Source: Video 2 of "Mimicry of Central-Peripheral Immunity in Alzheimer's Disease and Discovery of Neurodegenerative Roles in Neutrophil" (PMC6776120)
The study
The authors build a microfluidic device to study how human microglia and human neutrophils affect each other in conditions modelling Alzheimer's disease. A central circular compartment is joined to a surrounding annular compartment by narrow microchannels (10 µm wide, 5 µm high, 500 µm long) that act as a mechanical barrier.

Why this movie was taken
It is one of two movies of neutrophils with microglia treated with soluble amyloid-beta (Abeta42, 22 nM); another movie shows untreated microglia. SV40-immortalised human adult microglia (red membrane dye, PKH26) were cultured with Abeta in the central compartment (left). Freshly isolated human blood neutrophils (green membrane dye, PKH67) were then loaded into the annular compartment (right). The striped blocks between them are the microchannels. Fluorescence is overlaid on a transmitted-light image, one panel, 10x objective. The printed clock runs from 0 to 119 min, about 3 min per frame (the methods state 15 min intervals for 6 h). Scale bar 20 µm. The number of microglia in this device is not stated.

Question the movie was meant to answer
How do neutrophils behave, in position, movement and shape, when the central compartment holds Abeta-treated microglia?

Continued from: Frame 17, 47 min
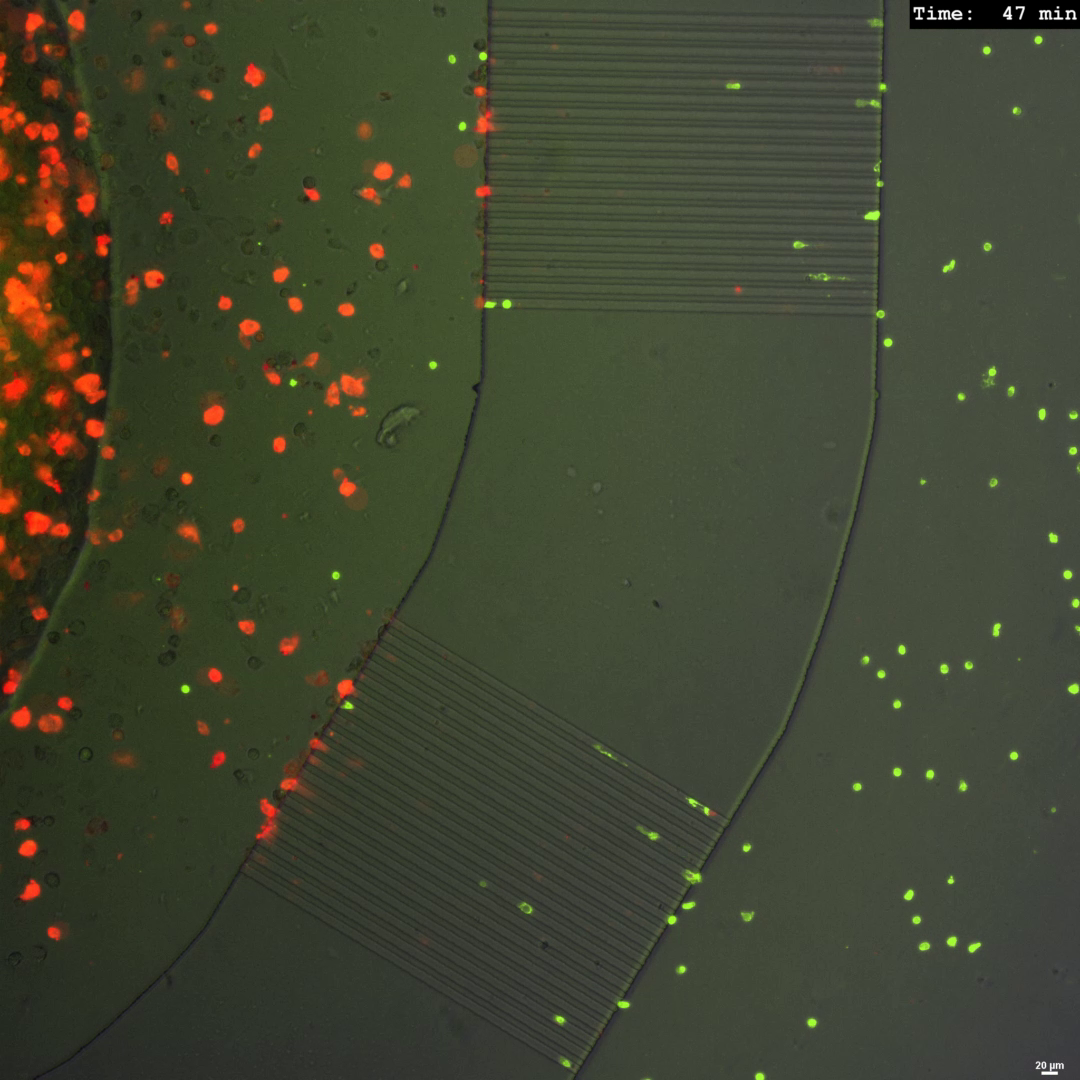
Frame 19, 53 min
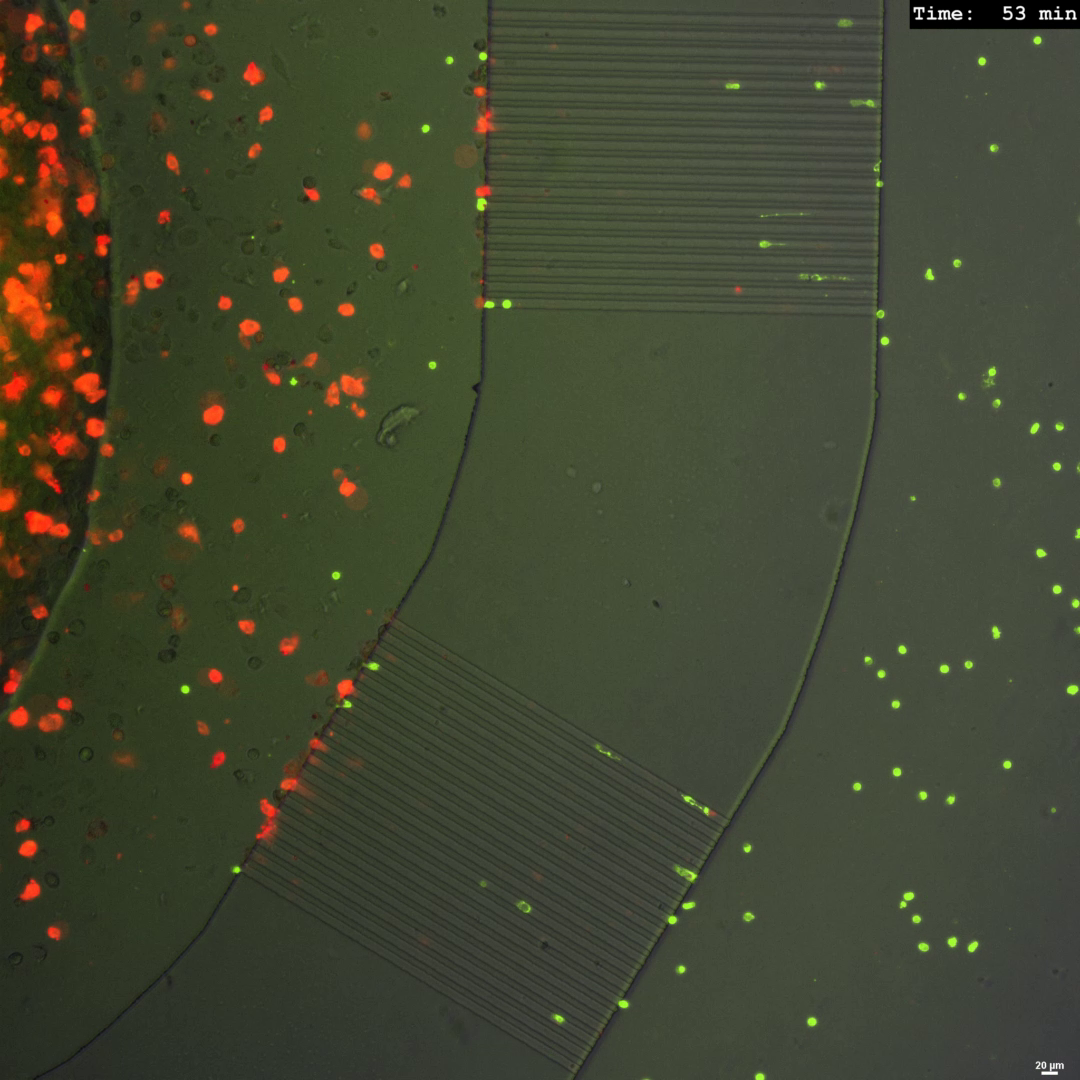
Recruitment comes in bursts: three neutrophils enter or creep along their channels, then shoot to the inner mouths. In the upper block, a cell leaves its outer mouth after 47 min, lies about 190 µm inside by 50 min drawn out into a long tail, and by 53 min probably sits at the inner mouth, leaving a thin PKH67-labelled streak behind. Its rear was probably anchored and shed membrane. Two lower-block cells inch 20 to 30 µm, then, if correctly matched, cover some 390 and 460 µm in 3 min. At 100 µm/min or more, this suggests that a cell plugging its channel yields to pressure.

Active migration continues too: one tailed neutrophil advances steadily at about 7 µm/min, while two others enter faster, at about 13 and 27 µm/min. Among the microglia, a recent arrival crawls about 45 µm deeper; the microglia look unchanged.

Most ring neutrophils now hold still, but a minority still move on the shared heading, one by about 55 µm in 6 min. Flow may therefore persist while firmer adhesion leaves fewer cells free to be carried.

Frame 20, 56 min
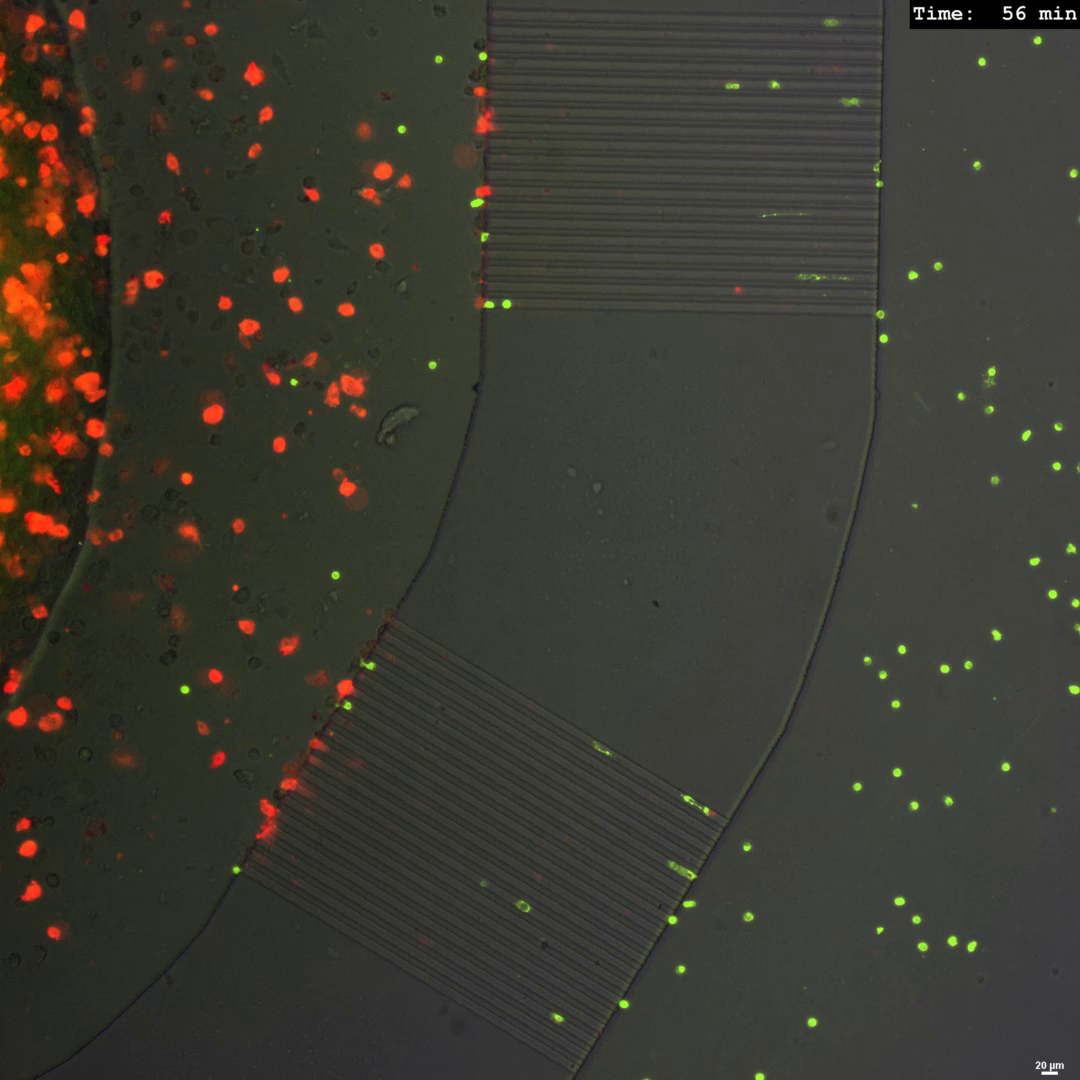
Channel crossing still combines steady crawling with sudden release. In the upper block, a PKH67-labelled neutrophil advances about 55 µm, nearly 20 µm/min, while another, apparently ahead of it in the same channel, does not move. Bulk flow should push on both, so this advance is probably active crawling. Two others gain 15 to 20 µm. By contrast, a short-tailed neutrophil disappears from mid-channel and a cell appears at the matching inner mouth, some 350 µm away. If it is the same cell, that again fits a plug yielding to pressure. The thin streaks left in other channels stay put, as shed, stuck membrane would.

Among the microglia, one recent arrival crawls about 30 µm deeper and another about 15 µm, while a neutrophil at an inner mouth elongates into the chamber. Earlier residents stay nearly still, and the microglia look unchanged.

Lower-block neutrophils mostly pause, one lengthening inward. In the ring, two neutrophils move 20 to 25 µm almost directly toward the upper barrier, compatible with attraction or drift.

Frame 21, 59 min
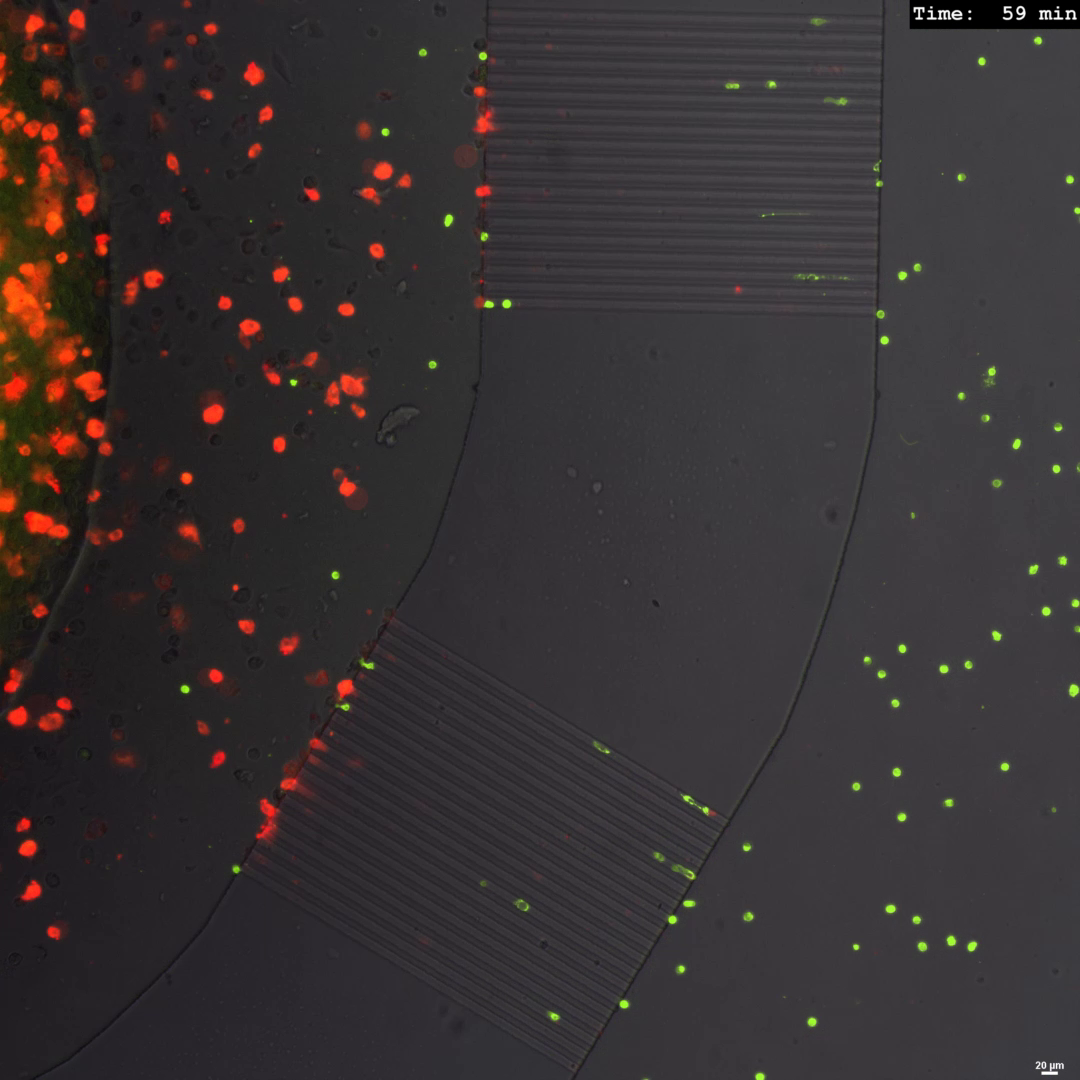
Neutrophils that have crossed are now dispersing among the Abeta-treated microglia, and these steps look like active migration. The PKH67-labelled cell elongating at an inner mouth leaves it and crawls about 40 µm into the chamber, near 14 µm/min, still polarised. Two recent arrivals move another 20 µm or so deeper. All three head inward but on different bearings, while earlier residents stay put, which suits self-propelled cells better than one shared current. A microglial attractant could guide them, though leaving a narrow exit would also look inward.

In the upper block, two neutrophils advance about 15 to 20 µm. The one that had been closing on a stationary cell ahead now almost stops behind it, perhaps obstructed. In the lower block, a small labelled body separates ahead of an elongated cell near the outer mouth, either a second neutrophil in file or a dividing trail of membrane.

Ring cells still drift up to about 40 µm past stationary neighbours. The microglia look unchanged.

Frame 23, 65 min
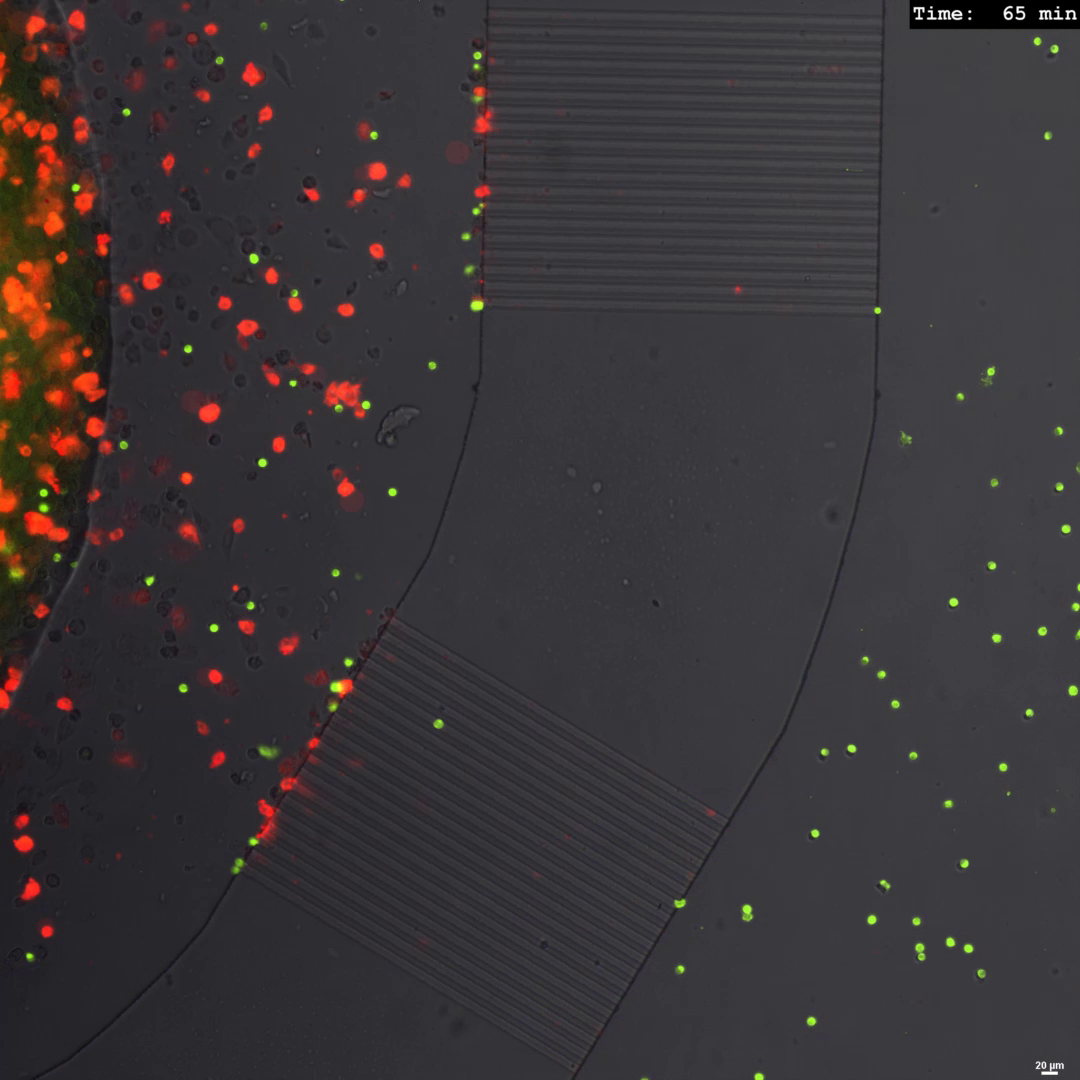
Neutrophils pour into the microglial compartment in one sudden, shared event, probably a mass release driven by fluid pressure. It may already be building by 62 min, when three upper-block cells run inward about 45, 75 and 130 µm in 3 min, the fastest above normal crawling speed, although most lower-block cells hold position. By 65 min both blocks are almost empty, with one compact PKH67-labelled cell left in a lower-block channel, while labelled cells at or beyond the inner mouths nearly triple, from about 14 to about 40. The visible channels held only about a dozen cells, so others must have come from the outer mouths, the ring or channels out of view. Many are rounded, some hundreds of micrometres inside. Covering that distance in 3 min would need 100 µm/min or more, too fast for crawling, so either a pressure pulse cleared the channels or some time went unrecorded.

Several earlier residents keep their places, as do many ring neutrophils, so firm adhesion probably resisted the disturbance, while the ring beside the upper block thins out. The thin streaks vanish too, so my reading of them as firmly stuck membrane looks too strong.

A few microglia shift, cluster or disappear, probably displaced rather than responding. This influx therefore says little about attraction by Abeta-treated microglia.

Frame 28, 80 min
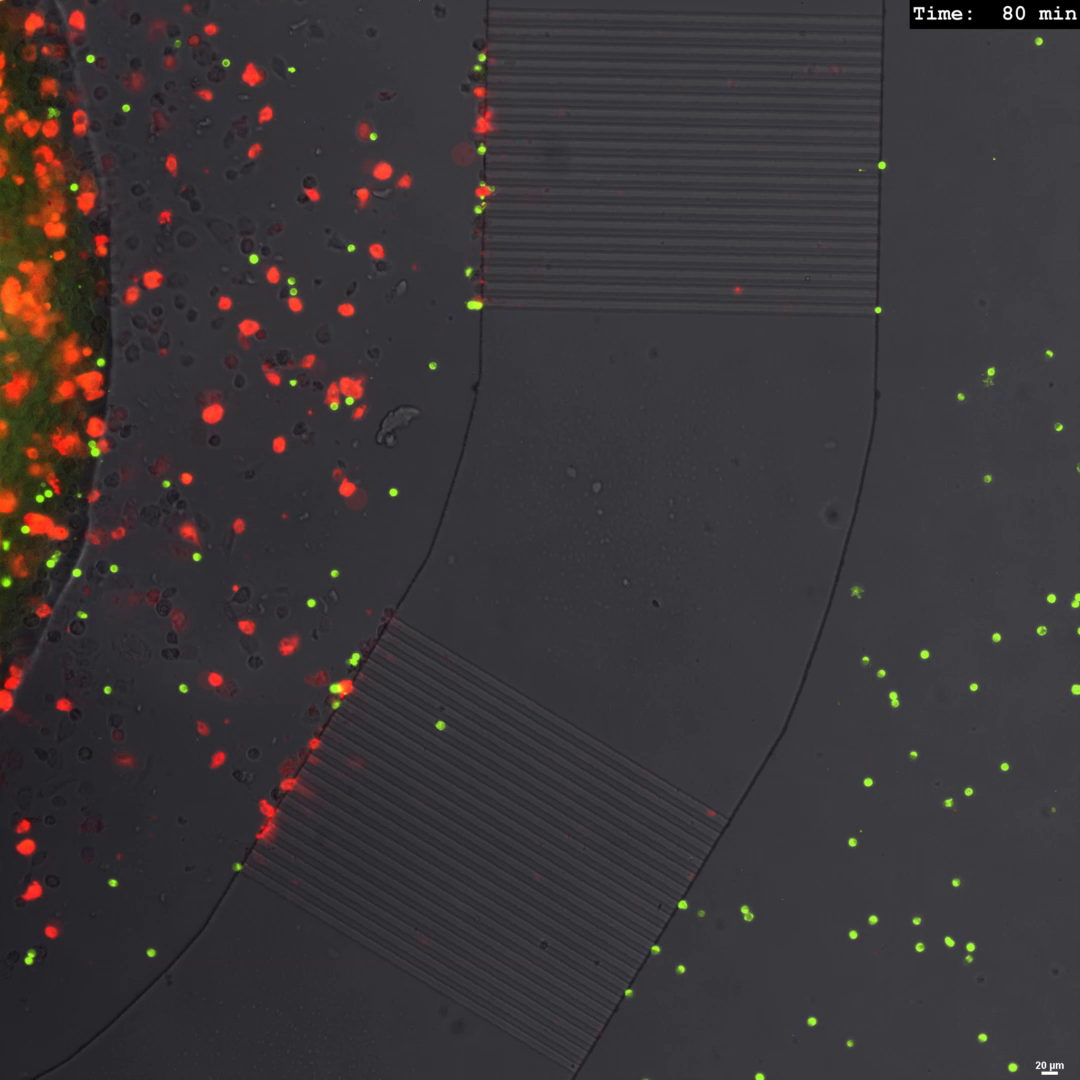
The influx settles into arrest: neutrophils spread among the microglia early, then most stop as compact, round cells. Up to about 71 min, PKH67-labelled cells still redistribute toward and into the dense microglial centre, where roughly a dozen more now lie. One, if correctly matched, travels about 60 µm in 3 min, then barely moves through 80 min. Fading flow fits this slowdown best, though lost polarity, stronger adhesion or receptor desensitisation could also hold cells in place.

Two neutrophils come to rest side by side against a microglial cluster by 68 min and stay. The cluster's outline shifts modestly, but a specific interaction cannot be read from this.

No new neutrophil visibly crosses the channels. The lone lower-block cell remains stuck, and new arrivals wait at outer mouths, two at the lower block by 71 min and one at the upper by 77 min. Many ring cells stay fixed while others relocate. Any remaining attraction is therefore not producing rapid entry, which supports the earlier burst being mainly mechanical. Other microglia change little.

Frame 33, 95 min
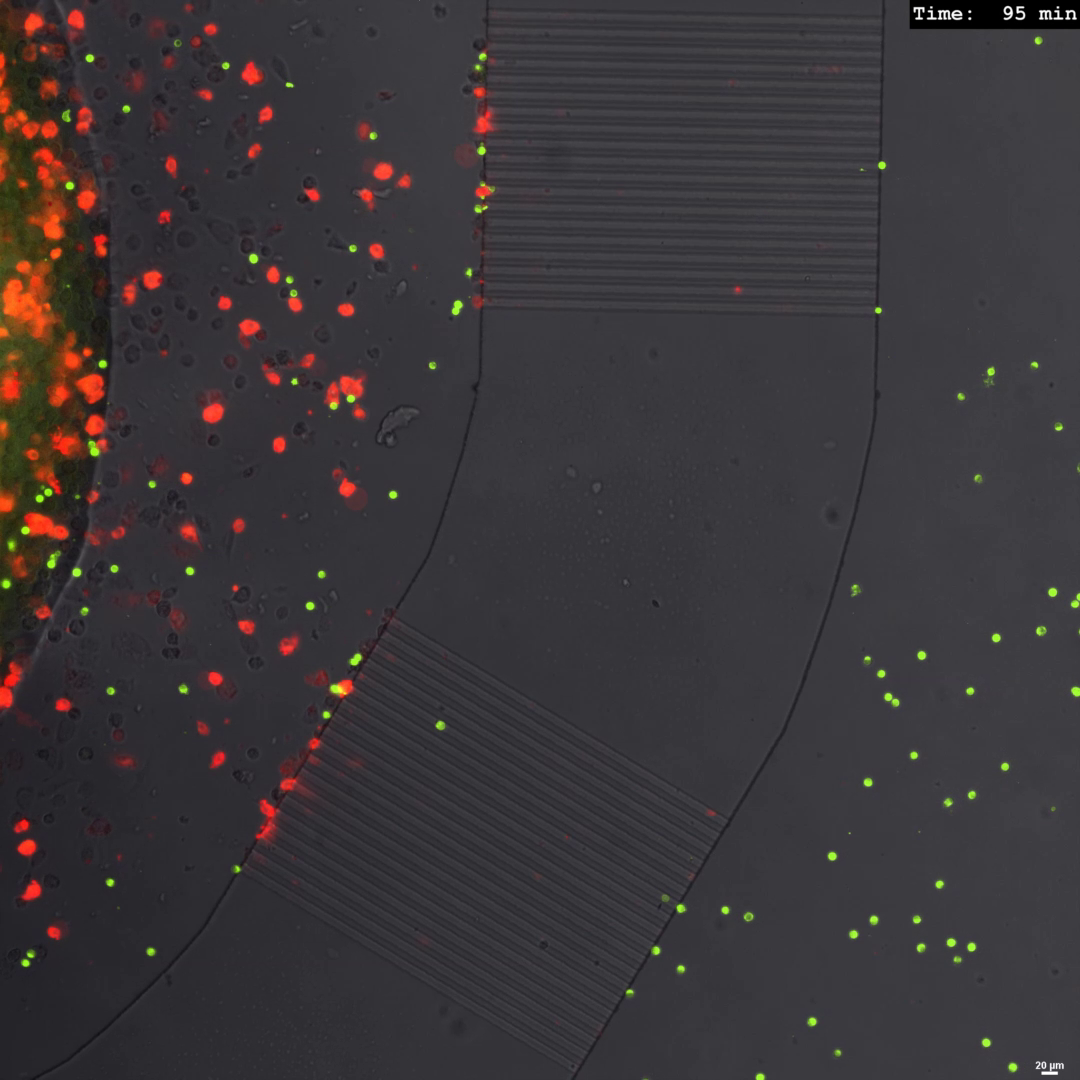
The neutrophils remain mostly arrested, and the motion left among the microglia is slow enough to be residual drift as easily as crawling. Most PKH67-labelled cells stay compact and in place, including two beside the microglial cluster. A few creep about 15 to 20 µm over 15 min, roughly 1 µm/min, mostly inward. A touching pair shifts about 20 µm off an upper inner mouth by 83 min, then stops, so the two may adhere to each other or have been carried together.

At the lower block, a dim ring neutrophil, if correctly matched, moves about 50 µm by 83 min, ending some 20 µm inside a channel, where it stalls. Another separates from a neighbour by 86 min and shifts about 25 µm toward the barrier. Entry is therefore not entirely shut off, but a weak inflow or a weak attractant could explain it. Other cells at the outer mouths still wait, and the lone mid-channel cell stays stuck. The microglia show no clear response.

